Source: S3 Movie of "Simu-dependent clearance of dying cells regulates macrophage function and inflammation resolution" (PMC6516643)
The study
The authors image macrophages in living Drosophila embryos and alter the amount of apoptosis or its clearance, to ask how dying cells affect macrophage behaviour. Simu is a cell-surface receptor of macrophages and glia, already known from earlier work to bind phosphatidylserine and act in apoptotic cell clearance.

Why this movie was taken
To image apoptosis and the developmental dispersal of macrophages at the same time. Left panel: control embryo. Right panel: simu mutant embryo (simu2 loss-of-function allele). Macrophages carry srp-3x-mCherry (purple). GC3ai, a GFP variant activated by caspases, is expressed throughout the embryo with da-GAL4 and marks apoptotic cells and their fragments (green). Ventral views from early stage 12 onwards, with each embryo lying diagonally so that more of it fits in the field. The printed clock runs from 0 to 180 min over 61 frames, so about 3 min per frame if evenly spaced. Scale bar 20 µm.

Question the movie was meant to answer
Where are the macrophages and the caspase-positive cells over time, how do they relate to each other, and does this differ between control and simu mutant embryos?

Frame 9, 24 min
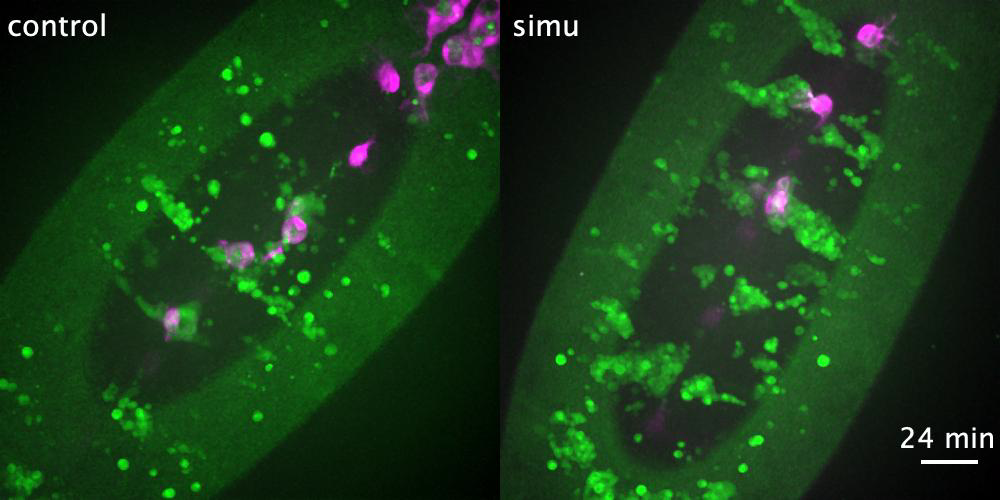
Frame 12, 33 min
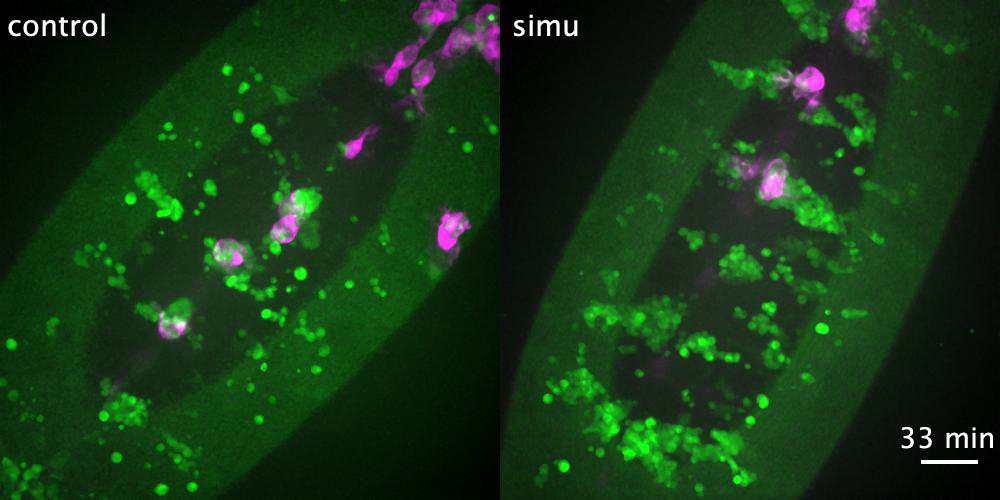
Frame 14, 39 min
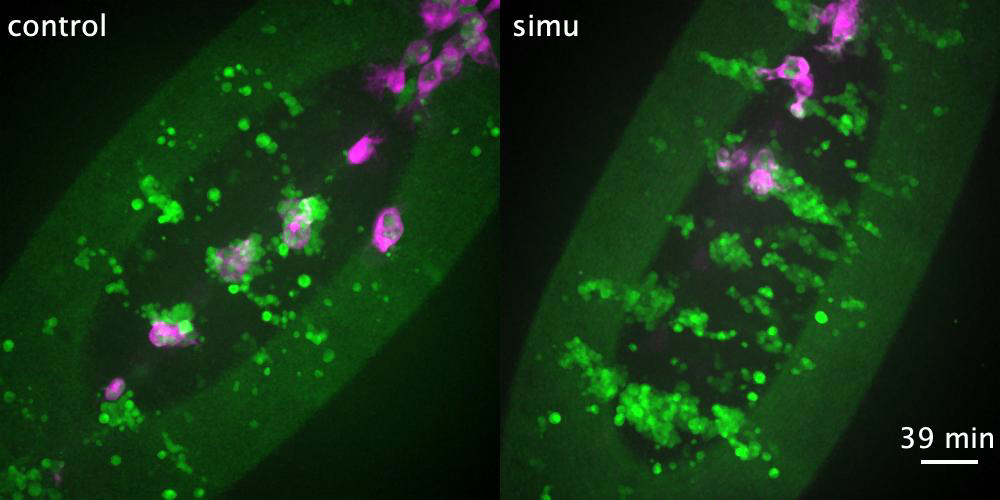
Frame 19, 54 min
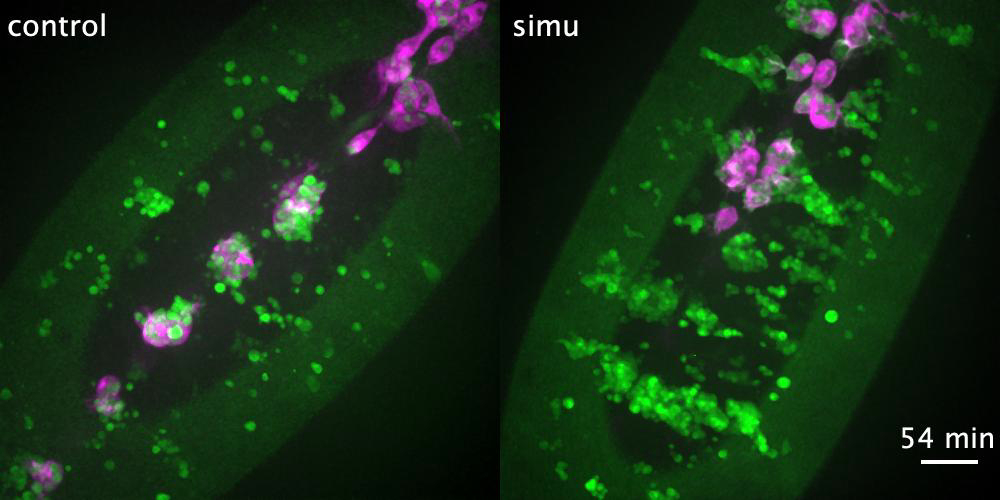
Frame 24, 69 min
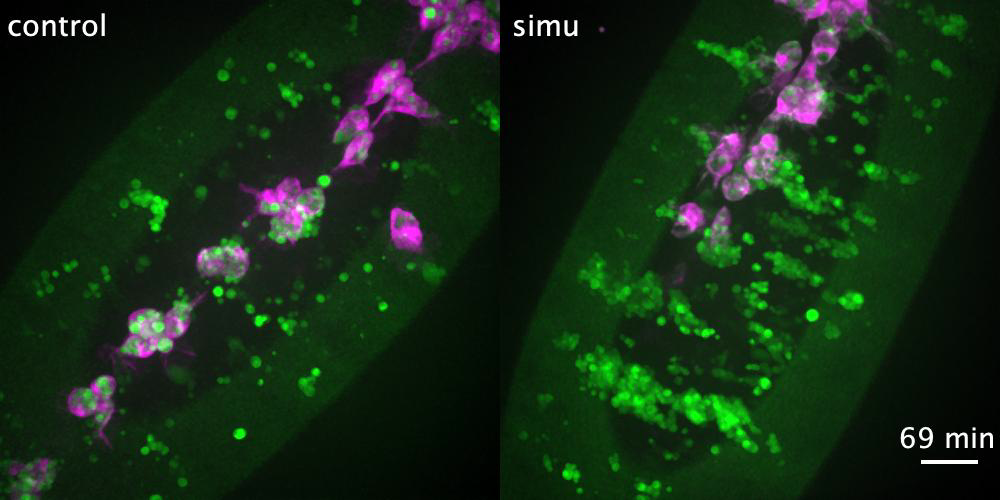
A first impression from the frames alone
Corpse-laden macrophages occupy evenly spaced midline foci before they form a file. Seen: at 45-60 min the control midline does not fill as a front moving back from the head. It holds four to five compact macrophage-plus-corpse foci with nearly constant spacing, about 30-35 µm by my estimate from the scale bar, with little mCherry between them. The rear foci brighten in place. Inference: even spacing plus in-place appearance suggests segmentally repeated exits or landmarks, such as dorsoventral passages through the nerve cord at the midline. The continuous file would then form by linking these local foci. Segmentally repeated corpse production alone could also set the spacing.

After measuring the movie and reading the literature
Macrophages appear at evenly spaced midline spots first
In one normal fly embryo, macrophages on the belly midline first stand at seven separate spots about 30 µm apart, the rear ones beside dying cells, and only later link into a continuous line.

What could not be tested comes first. There is no segment marker, no depth information and no embryo without apoptosis at this stage in the movies opened, so the cause of the pattern is inferred, and the time course comes from one control embryo.

Macrophages are usually described as a column moving back along the ventral midline. In this control embryo, at 48-60 min, the midline instead holds seven separate macrophage foci, 30-31 µm apart with a variation of 10-16%. This is more regular than random placement (p=0.002; only 0.02-0.04 under strict crowding), and autocorrelation gives 31.6 µm (p=0.0085). The foci join into a file at 72-75 min. Four or five of the seven carry many corpses; the two front ones carry few.

Three of seven foci clearly appear in place. At s 238 no sharp macrophage lies within about 28 µm one frame earlier, although crawling that far would take about 19 min at the published speed. The others are present from the start, touch a neighbour or lie near the head column. Onsets still run front to back.

By eye, corpses are there before the macrophage in all three. The midline-strip measure confirms this at only one, since the other two clusters lie to the side. The tight macrophage-corpse register was measured after engulfment and does not show order.

Segment-spaced corpse clusters are the best explanation for the rear foci. Banded corpses stand where simu macrophages are absent, and Fig 3h shows a second control embryo with clumps on apoptotic bands. Control macrophages in S1 have a 33-35 µm period at a later stage. But simu macrophages show no significant period in either movie, and simu corpses in only one of three strips.

Exit through passages in the nerve cord remains possible and unproven. Deep blurred macrophages exist beforehand, dorsal pioneers lead and midline pores hold macrophages later. Yet the deep spots lie between foci, and in S2 no nucleus was seen crossing; one dim nucleus crept back along the ventral edge before brightening. Surface crawling out of focus is at least as likely.

The source paper pictures the clumps (Fig 3h) but does not describe or measure them in the passages read. What is left as new is modest: the spacing, three in-place onsets and the order foci-then-file. Deep 3D tracking with Engrailed and midline markers, and the same measurement in apoptosis-null H99 embryos at stage 12, would decide.

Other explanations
(1) Segmental dorsoventral passages as entry points, the first reader's idea. For: 3 of 7 in-place onsets, faint deep macrophages beforehand, dorsal pioneers ahead at stage 12, later-stage macrophages in midline pores (PMC7428013). Against: deep spots lie between foci and persist; 0 nuclei seen crossing in S2, where new ventral nuclei start at the outer ventral edge. About 0.3.
(2) Crawling along the ventral surface outside the imaged range. For: front-to-back onset; one dim S2 nucleus moves back along the ventral edge (x 268 to 281, frames 52-56) before brightening. Against: 28-33 µm gap at s 238. About 0.4.
Rivals 1 and 2 concern the route and can hold together with corpses as the anchor.
(3) Cell-cell repulsion alone. For: with strict 60 px exclusion the regularity is only p 0.02-0.04; the two front foci hold few corpses. Against: rear foci sit at corpse clusters. About 0.2.
(4) Focus change or slow movement of the embryo into focus at the rear. Against: neighbouring corpses and foci stay sharp. About 0.05-0.1.

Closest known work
Nearest: PMC6516643, the source (opened, passages and figures): Fig 3h already pictures clumps on apoptotic bands. What is left is the measured spacing, the in-place onset at 3 of 7 foci and the order foci-then-file.
PMC7428013 (passages opened): macrophages in midline pores at a later stage; early apoptosis at segmental boundaries; no seeding of foci.
PMC6231689 (opened): epidermal apoptosis mapped within segments; midline excluded, no macrophages.
PMC4194352 (review, opened): Pvf-guided movement along a channel, then lateral exit; no foci.
PMC7612538 (opened): macrophages clear corpses at the CNS-hemocoel interface; no spacing.
Evans et al. 2010 (Development), the cited dispersal/VNC paper, was not found or read and may describe this.

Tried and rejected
Random placement: rejected, weakly at 60 px exclusion. Repeated frames: none. S2 as proof of dorsoventral transit: rejected, 0 crossings seen; sudden brightening there may be cells moving sideways into an 80 µm stack. Simu macrophage periodicity as a repeat: not significant in S3 or S1. Deep spots directly under foci: rejected. Strip-based proof that corpses come first at all rear foci: failed at 2 of 3. Not run: a 2D off-phase control for corpses-first, which the remaining calls did not allow.

